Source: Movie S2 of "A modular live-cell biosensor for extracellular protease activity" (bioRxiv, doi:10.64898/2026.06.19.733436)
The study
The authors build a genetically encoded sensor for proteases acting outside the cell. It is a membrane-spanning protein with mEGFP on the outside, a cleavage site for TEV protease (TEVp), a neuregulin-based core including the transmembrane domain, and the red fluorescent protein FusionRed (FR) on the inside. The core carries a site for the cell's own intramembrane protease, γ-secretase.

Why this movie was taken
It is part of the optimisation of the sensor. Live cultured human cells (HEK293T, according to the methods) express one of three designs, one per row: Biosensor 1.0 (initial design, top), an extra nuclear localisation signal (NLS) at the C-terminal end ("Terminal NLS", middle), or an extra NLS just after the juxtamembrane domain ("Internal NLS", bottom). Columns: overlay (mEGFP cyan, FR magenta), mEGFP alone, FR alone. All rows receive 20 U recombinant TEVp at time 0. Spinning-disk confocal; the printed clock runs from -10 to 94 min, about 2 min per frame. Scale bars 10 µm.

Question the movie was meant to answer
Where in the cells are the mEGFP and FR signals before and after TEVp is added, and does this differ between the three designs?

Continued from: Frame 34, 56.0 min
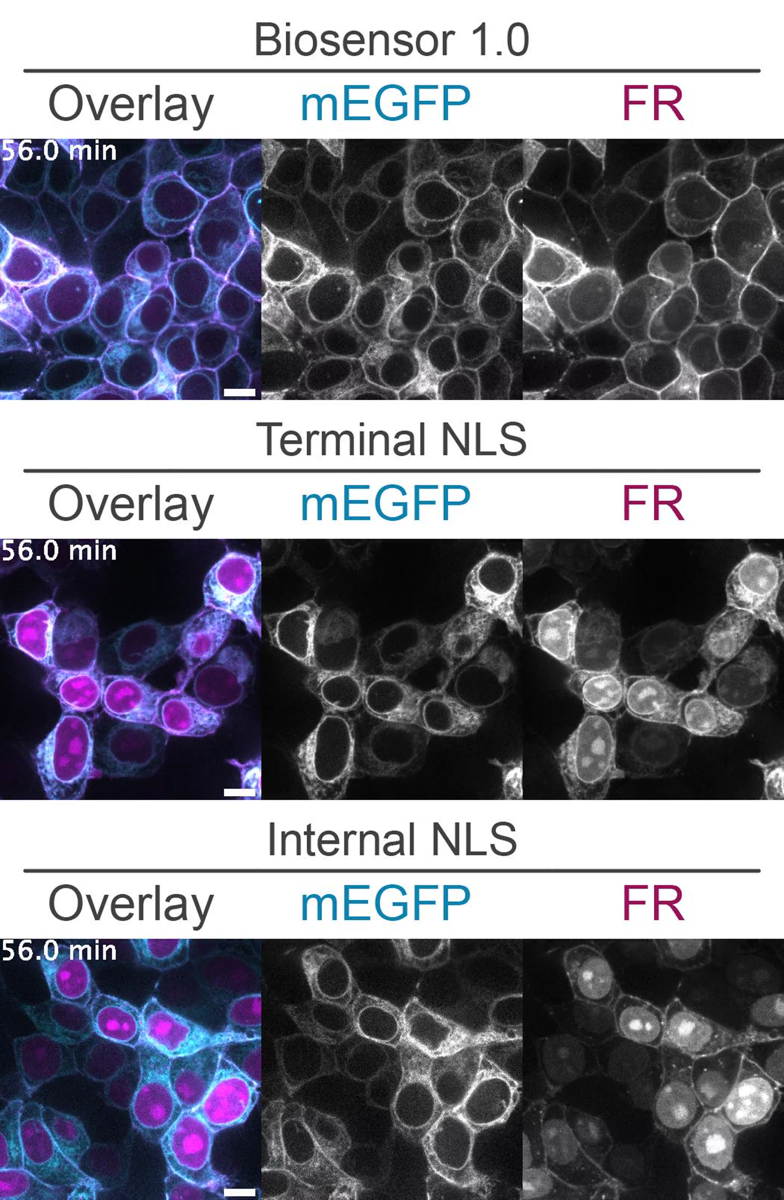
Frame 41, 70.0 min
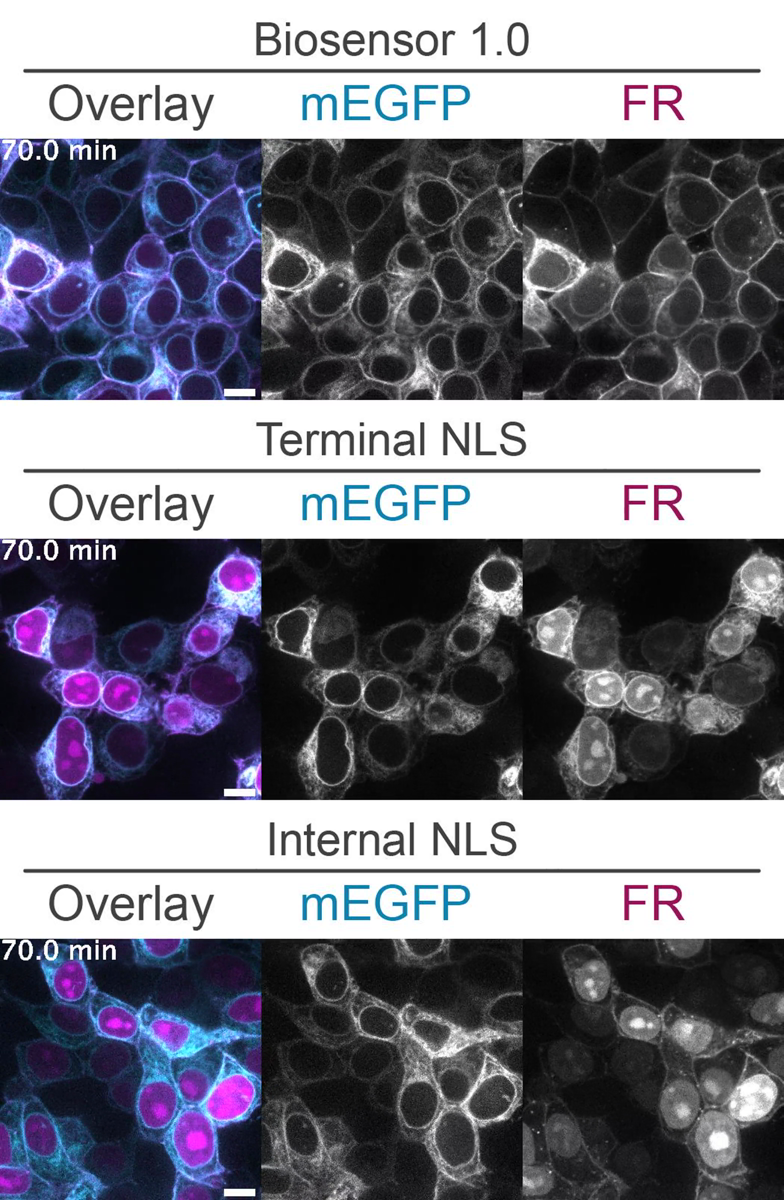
The relay has nearly reached a plateau in most cells of both NLS designs. Over these 14 minutes average nuclear FR stays high with little further gain, while mEGFP remains excluded from well-focused nuclei. The brightest Internal NLS nucleus still fills, so the most sensor-rich cells are not finished. Elsewhere import and release are probably close to balanced by export and degradation, or little cleavable surface sensor is left. The Terminal NLS nucleus that sharpens into a round disc with a nucleolus-like spot, and the neighbour whose nucleus shrinks and blurs, probably moved through the focal plane; neither need reflect new FR import or loss.

The internal mEGFP pool still persists at 70 minutes. Since ER export often takes under an hour, ongoing synthesis probably refills it, or part of it is retained there. Terminal NLS nuclei keep strong mEGFP rims; the exposed NLS might draw some intact sensor into the inner nuclear membrane, as a basic motif does for a viral membrane protein (PMC8402719), though ordinary ER would also give a rim.

Biosensor 1.0 is the design still losing FR: its borders thin by about a tenth more and its nuclear haze dims slightly. Release and loss of the fragment probably continue, without concentration in nuclei.

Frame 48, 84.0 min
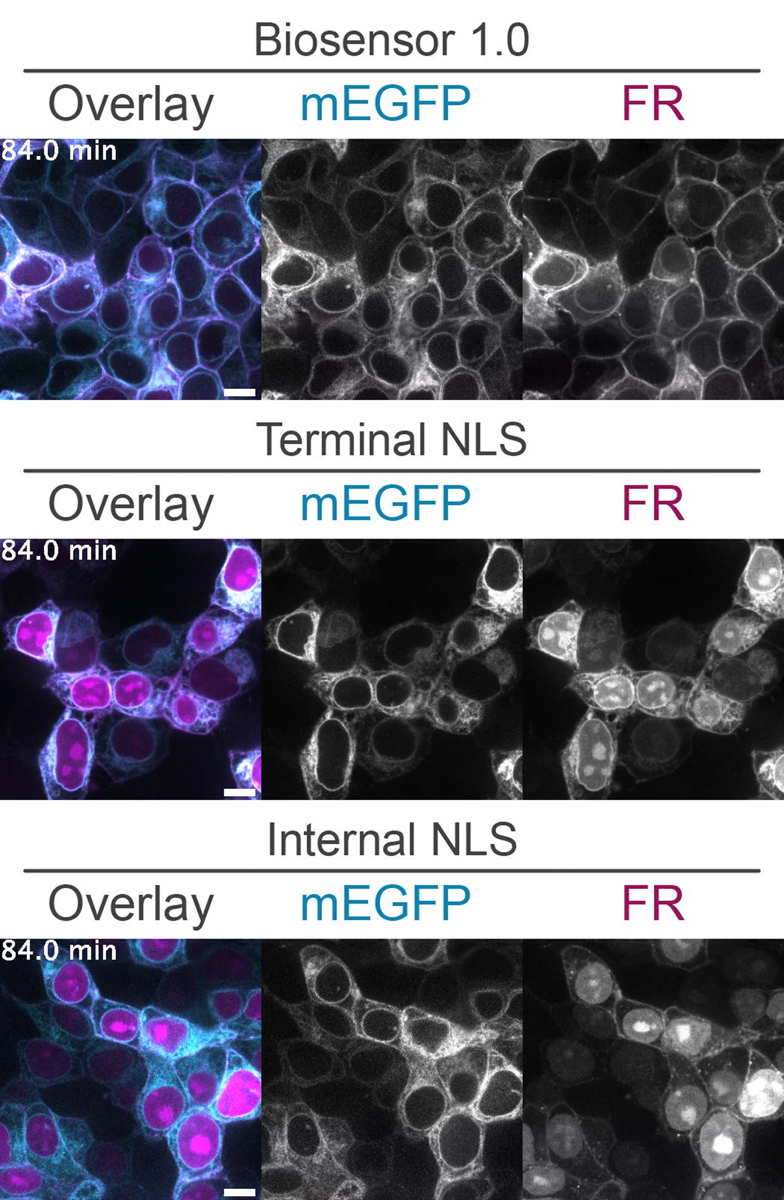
The sensor relay holds its plateau, with nuclear FR high in both NLS designs and mEGFP still excluded. Internal NLS cells keep bright FR in their probable nucleoli. Some of these spots sharpen while one fades, and that mixed direction fits nuclei shifting through focus better than a new wave of import. The blurred Terminal NLS nucleus noted at 70 minutes now has a clearer outline and again excludes mEGFP, supporting that focus explanation.

Terminal NLS cells still contain abundant ER-like sensor carrying both markers, so even prolonged TEVp exposure leaves a protected reserve. The nuclear rim that has carried mEGFP-marked indentations since about 40 minutes keeps them, with small spots just inside it, so these are probably lasting folds of the nuclear envelope rather than mEGFP released into the nucleus. A weakly expressing neighbour's nucleus becomes more deeply notched beside a mass of ER-like membrane.

Biosensor 1.0 cells still show FR on their borders, at about half the signal present before TEVp, and their nuclear haze keeps fading. Waiting longer therefore does not close the gap with the NLS designs. Because membrane FR has fallen without collecting elsewhere, weak nuclear retention followed by loss of the fragment explains this better than a failure of release.

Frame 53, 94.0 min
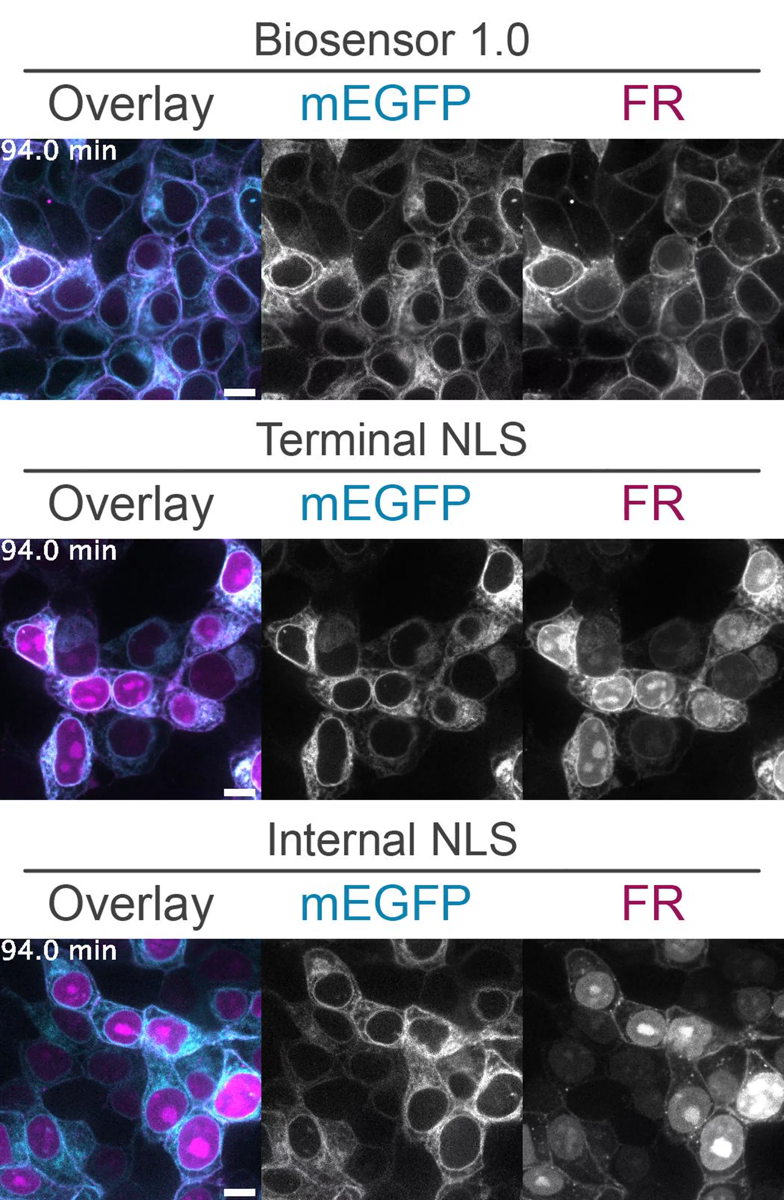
The sensor system stays on its plateau through the last 10 minutes: FR remains concentrated in the nuclei and probable nucleoli of both NLS designs, without a clear further rise, and mEGFP remains outside. Nucleolar spots blur in some Terminal NLS cells, but the nuclei keep their FR, so a focus shift is likelier than loss of the fragment. The dimmest Terminal NLS nuclei belong to cells with weak mEGFP too, so low expression may explain their poor response. One large cell is an exception: its borders were bright before TEVp and have faded, yet its nucleus gained little FR, so import or survival of the fragment may differ there.

The small mEGFP spots inside one nuclear rim stay at the envelope and do not spread inward, consistent with folds.

Biosensor 1.0 cells keep weakened FR on their borders and ER-like mEGFP inside, without nuclear concentration. Either added NLS therefore turns TEVp exposure into a clear nuclear FR readout, probably by improving import and retention; whether it also speeds γ-secretase release cannot be separated here. This movie has no enzyme-free control, but in the study's companion movies PBS leaves both Biosensor 1.0 and a later sensor version at the membrane, which supports TEVp dependence.

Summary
The sensor works as a two-step relay. TEVp sheds mEGFP outside the cell, then γ-secretase should cut the remaining stub within the membrane, freeing FR to enter the nucleus. From -10 to -2 min, mEGFP and FR shared the cell borders and most nuclei were dark, with a faint FR haze and nucleolus-like spots in some Internal NLS nuclei. A sudden change in cell shape or focus at 0 min, which companion movies tie to adding the TEVp solution rather than to cleavage, hides the earliest response. Nuclear FR began rising in both NLS designs by about 6 min, was clear by 14 min and strong by 28 min, with bright probable nucleoli. Borders lost mEGFP and FR. The rise slowed from about 42 to 56 min and most cells stayed near a plateau to 94 min, though the brightest Internal NLS nucleus kept filling to beyond 70 min. Biosensor 1.0 also lost border mEGFP, and its border FR signal fell by about half. A weak haze in nucleus and cytoplasm rose until about 28-36 min, then faded, so its fragment is probably released, spreads and is lost. In all designs, mEGFP remained in an ER-like pool, probably out of TEVp's reach. One Biosensor 1.0 cell divided between about -2 and 6 min.

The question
Before TEVp (-10 min), both markers lie at the plasma membrane in all designs, with mEGFP also in an ER-like network. Several Terminal NLS cells hold both markers in that network and on nuclear rims, as expected if the C-terminal NLS causes some mis-trafficking. After TEVp (28, 56 and 94 min), mEGFP weakens at borders and remains mainly internal, outside nuclei. FR concentrates in most Terminal and Internal NLS nuclei, but in Biosensor 1.0 it stays as a shrinking border signal and a weak, diffuse haze. The movie answers location and design difference clearly, and only partly the cause. It contains no control, but in companion movies Biosensor 1.0 keeps its border FR with PBS, a CD28-based control largely keeps it after TEVp sheds mEGFP, and γ-secretase inhibitors hold a later sensor's FR at the membrane. Bleaching is therefore unlikely to explain the FR loss. Uneven expression and display limits prevent a firm ranking of nuclear signal at the two NLS positions.

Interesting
1. FR gathers in nucleolus-like spots in both NLS designs. Basic clusters help some proteins bind RNA and enter nucleoli (PMC2668802), so the NLS may hold the fragment in the nucleus. I am fairly confident of the location and less so of the mechanism. Test with a nucleolar marker, NLS mutants and FRAP.

2. Biosensor 1.0 loses about half its border FR without gaining it in nuclei. Its fragment is probably released but degraded, as reported for some other γ-secretase products (PMC6756091), so nuclear import by the NLS might also protect it. Confidence is good for the loss, moderate for release and low for protection. Test by immunoblotting stub and free fragment over time, with proteasome and γ-secretase inhibitors.

3. Terminal NLS cells keep an internal pool carrying both mEGFP and mature FR, with strong nuclear rims, to 94 min. An NLS on an uncut membrane protein may draw it toward the inner nuclear membrane and away from export. I am confident of persistence, unsure of its cause. Test by mutating the NLS at matched expression, with brefeldin A or cycloheximide and ER, lamina and surface labels.

